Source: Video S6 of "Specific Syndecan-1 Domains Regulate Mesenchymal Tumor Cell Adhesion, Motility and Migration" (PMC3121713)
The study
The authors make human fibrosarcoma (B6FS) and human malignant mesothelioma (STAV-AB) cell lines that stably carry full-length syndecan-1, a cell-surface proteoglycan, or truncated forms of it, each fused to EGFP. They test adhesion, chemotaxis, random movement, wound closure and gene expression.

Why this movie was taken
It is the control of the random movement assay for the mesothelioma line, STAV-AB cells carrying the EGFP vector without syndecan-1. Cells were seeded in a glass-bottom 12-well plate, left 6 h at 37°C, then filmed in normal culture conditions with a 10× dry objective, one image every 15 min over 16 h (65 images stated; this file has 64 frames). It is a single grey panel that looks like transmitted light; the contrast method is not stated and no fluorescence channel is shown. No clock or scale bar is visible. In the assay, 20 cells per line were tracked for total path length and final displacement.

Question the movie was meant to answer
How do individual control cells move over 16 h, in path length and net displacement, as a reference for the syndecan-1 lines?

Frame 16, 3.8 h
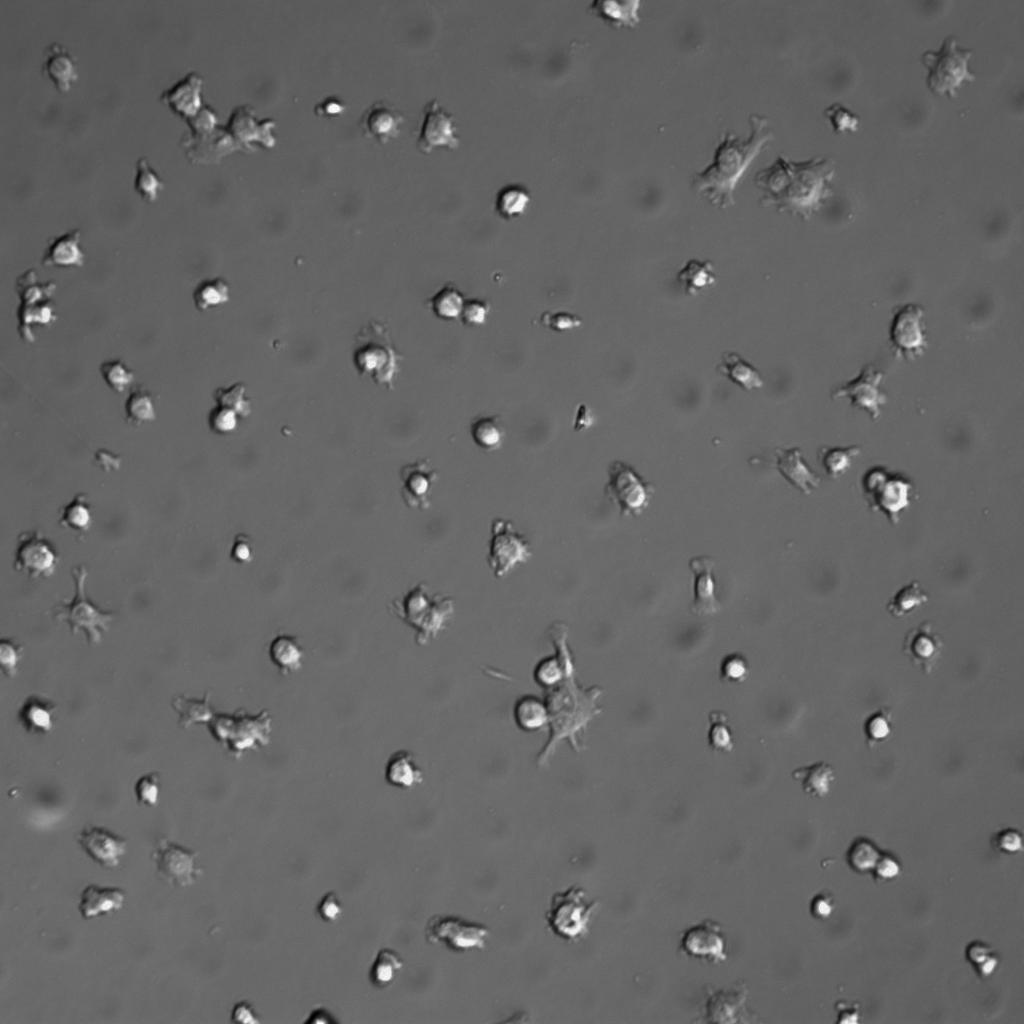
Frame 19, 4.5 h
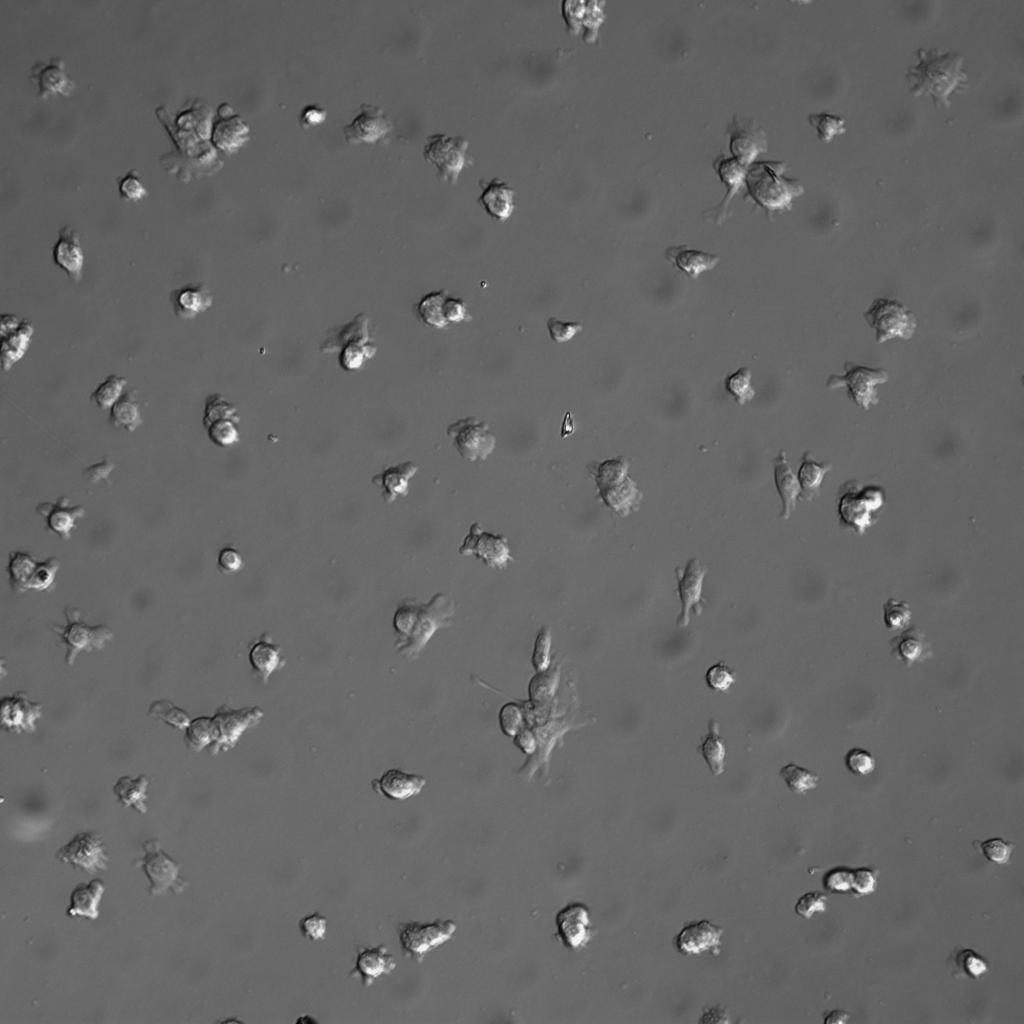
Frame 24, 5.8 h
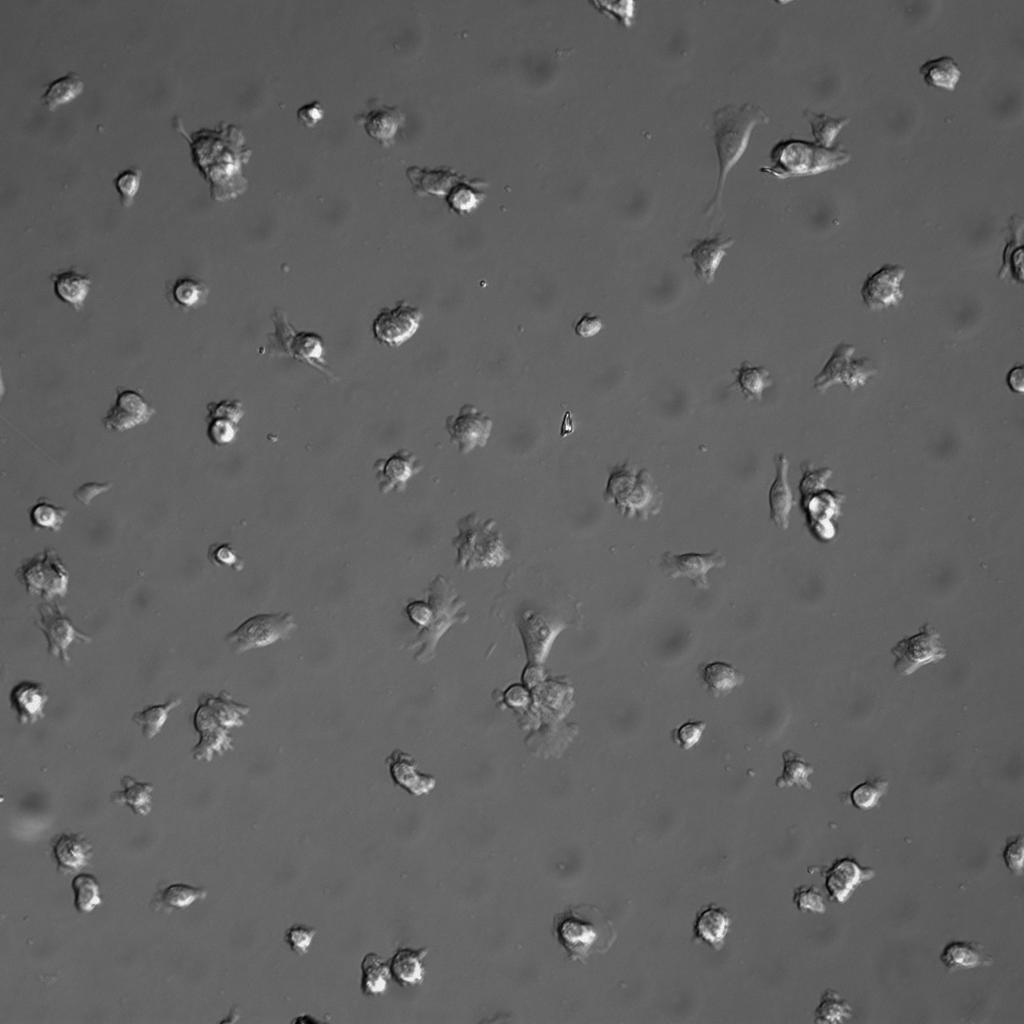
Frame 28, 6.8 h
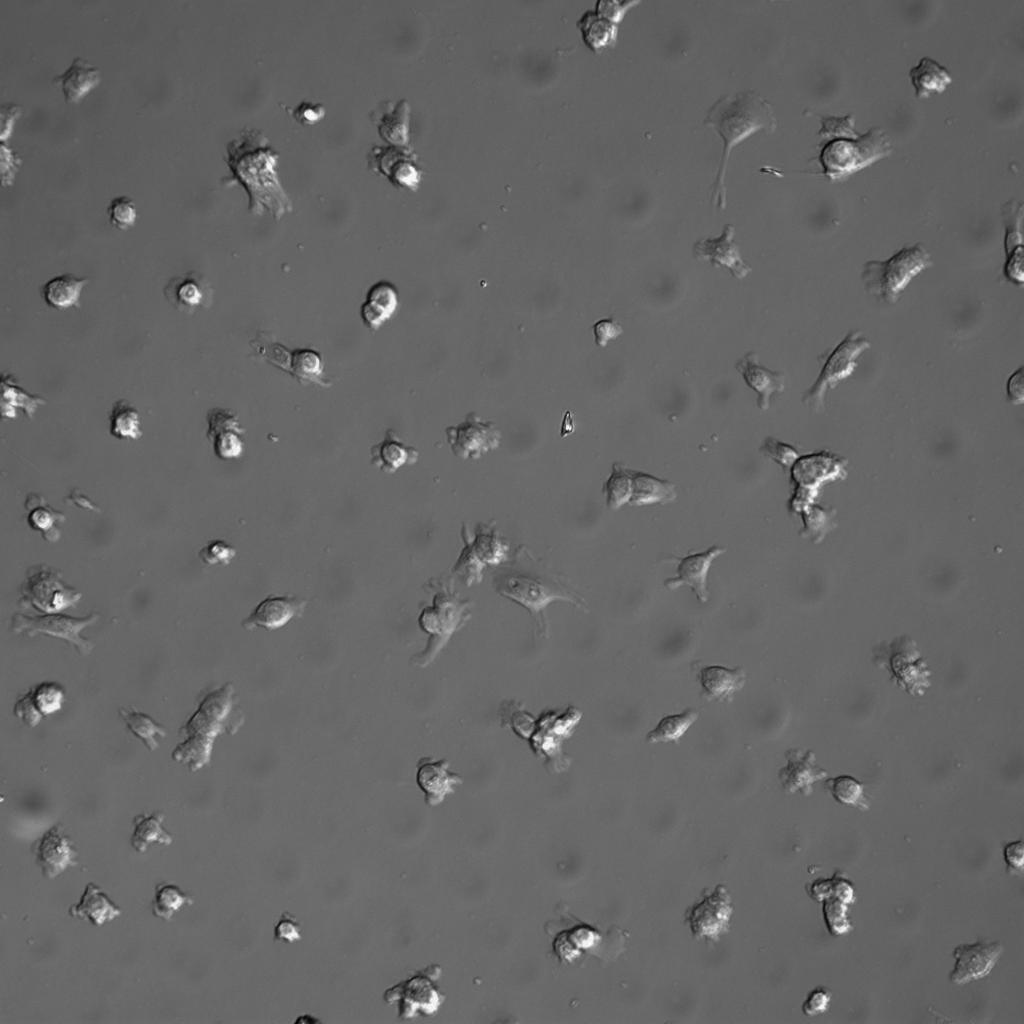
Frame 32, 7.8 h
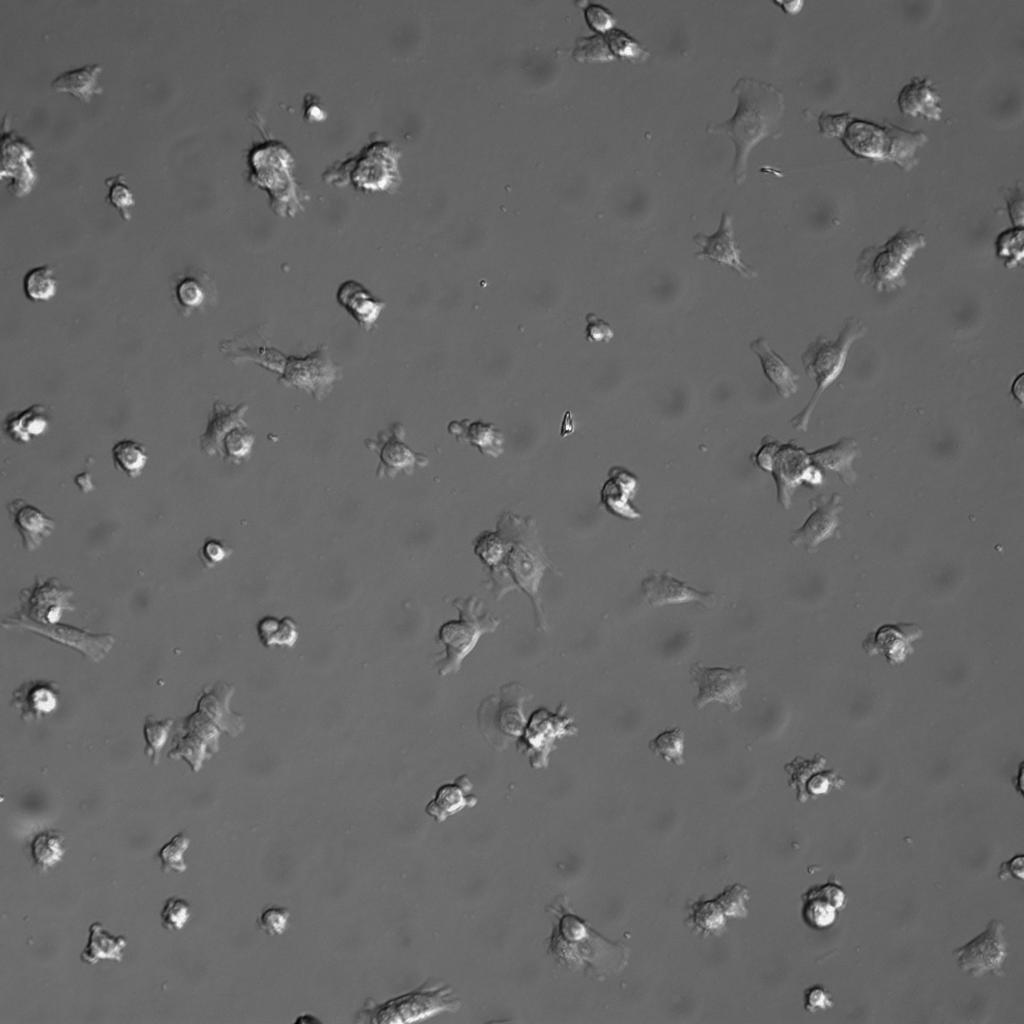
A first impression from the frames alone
Two separate cells meet and are afterwards followed as one single-sized cell. Two distinct cells lie here from 0 h. They touch at about 4.0-4.8 h and share one bean-shaped outline at 5.2-5.8 h. By 6.8-7.0 h only one compact oval remains, about the size of one original cell, and it is followed as one cell to the end. In the frames shown I see no second cell leaving. Stable overlap usually leaves two bodies or a larger outline. Possible explanations are cell-in-cell internalisation, fusion, tight stacking, or an unseen departure or death of one partner. Cell-in-cell figures are described in mesothelial effusion cytology. The notes do not follow this pair.

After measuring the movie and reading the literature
Two tumour cells pack together and stay together
One pair of crawling mesothelioma cells packs into a single outline and moves on as one body for about ten hours without a cell being seen to leave; the movie cannot show whether one cell lies on, inside or fused with the other, and close stacking is the most ordinary answer.

The decisive test is missing: without labels or depth, this movie cannot tell stacking from internalisation or fusion. The claim kept is narrow and concerns one pair.

Two mesothelioma cells are separate for five frames and touch from frame 6 (1.25 h), earlier than the reader thought. A seam is visible to frame 21. From frame 22 there is one outline; at frame 24 a smooth dome sits in a granular crescent, and by frame 28 the body is compact. No cell is seen leaving to the end. The body looks single-sized only for a while: about 2380 px as a pair, 1367 px at frame 28, then mostly 2000-2600 px late in the movie.

Was a partner lost? I estimated optical mass from shear contrast, assuming a DIC-like image. The two cells hold about 40% and 60% of their sum, so losing one should leave 0.6 or 0.4. Across the merge the ratio is 1.03, against a median of 1.05 and a tenth percentile of 0.90 in 29 lone blobs. Other readings are less kind. The proxy falls by a third at a refocus with both cells visible; frames 25-28 dip to 0.88; over a long window the pair reads 0.88 while lone blobs mostly rise; and among blobs of similar area it is only at the 85th percentile. Loss is therefore unlikely, not excluded.

Lasting union is uncommon but not unique. Of 87 detected merges in the stricter count, 54 split. Three lasted at least 42 frames, of 34 that began early enough, and two of those three compacted. A nearby cluster looks like one round body in frames 43-44 and then shows lobes again at frame 45. This speaks directly against reading a single outline as fusion or internalisation. Our pair also looks two-lobed at frame 50. I therefore favour tight stacking, with cell-in-cell next. S7-S10 gave no clean repeat in a weak screen.

The source paper plots line averages only, and the passages found do not mention such events. Entosis in adherent A431 and MCF7 cells, filmed and proven by microscopy, is the nearest work opened; what would be new is the mesothelioma setting, if internalisation were shown. A practical point is that such a pair could be tracked as one cell. Separately, a debris particle shifts about 67 px by frame 19, similar to the roughly 55 px mean displacement plotted for this line, if the pixels are the same; I did not test whether the authors corrected for drift.

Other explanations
1) Cell-in-cell, 0.23. For: at frame 24 a smooth dome sits in a granular crescent; in frames 29-38 a ring with a central dot has a granular skirt; duration fits published stages of 1, 7, 3, 3 and >24 h. Against: no vacuole rim seen, and lone cells also show one ring with a dot. 2) Fusion, 0.12. For: one granular outline spreading to 2000-2600 px. Against: two nuclei never resolved; lobes at frame 50. 3) One partner lost by departure or death, 0.08. For: a rounded cell in S7 vanishes within one interval; blebby edge in frames 25-27; long-window mass low relative to lone-blob drift. Against: no step at the merge, no cell or debris seen leaving. 4) Imaging artefact: about 67 px of stage drift by frame 19 and a refocus at frames 18-19 precede the single outline and cannot make it; they do disturb the mass proxy.

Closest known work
Nearest: PMC5624876 (opened by keyword): entosis in adherent A431 and MCF7 cultures, 1.5-2% of cells, 13 MCF7 cells filmed, 9 inner cells degraded, 4 released. Same: same-type partners in an attached tumour culture, over hours. Differs: carcinoma lines, internalisation proven by electron and confocal microscopy. Left as new: at most the mesothelioma line and the filming of approach and packing, with mechanism unproven. PMC10907354 (opened by keyword): entosis review, including adherent cells and mitosis. PMC4631112 (opened by keyword): internalised cells in a canine pleural mesothelioma effusion, fixed cytology. Abstracts only: PMC5505699 and PMC5101832, PMC2669054.

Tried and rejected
Footprint as the size test: changes with spreading. Mass comparison with small blobs only: biased, because mass follows area (r=0.86); replaced by area-matched and same-window tests. S7 candidate (266,776): tracking error, one cell vanishes. S8 candidate (328,963): defocused, cannot be read. S9 candidate (990,451): my straight-line crop missed the object, so not judged. S8 candidates (170,887) and (42,23): not inspected. Main (836,884): three or more bodies that pack and reopen. Enlargement of nuclei: ambiguous. One script returned no output and was rewritten.

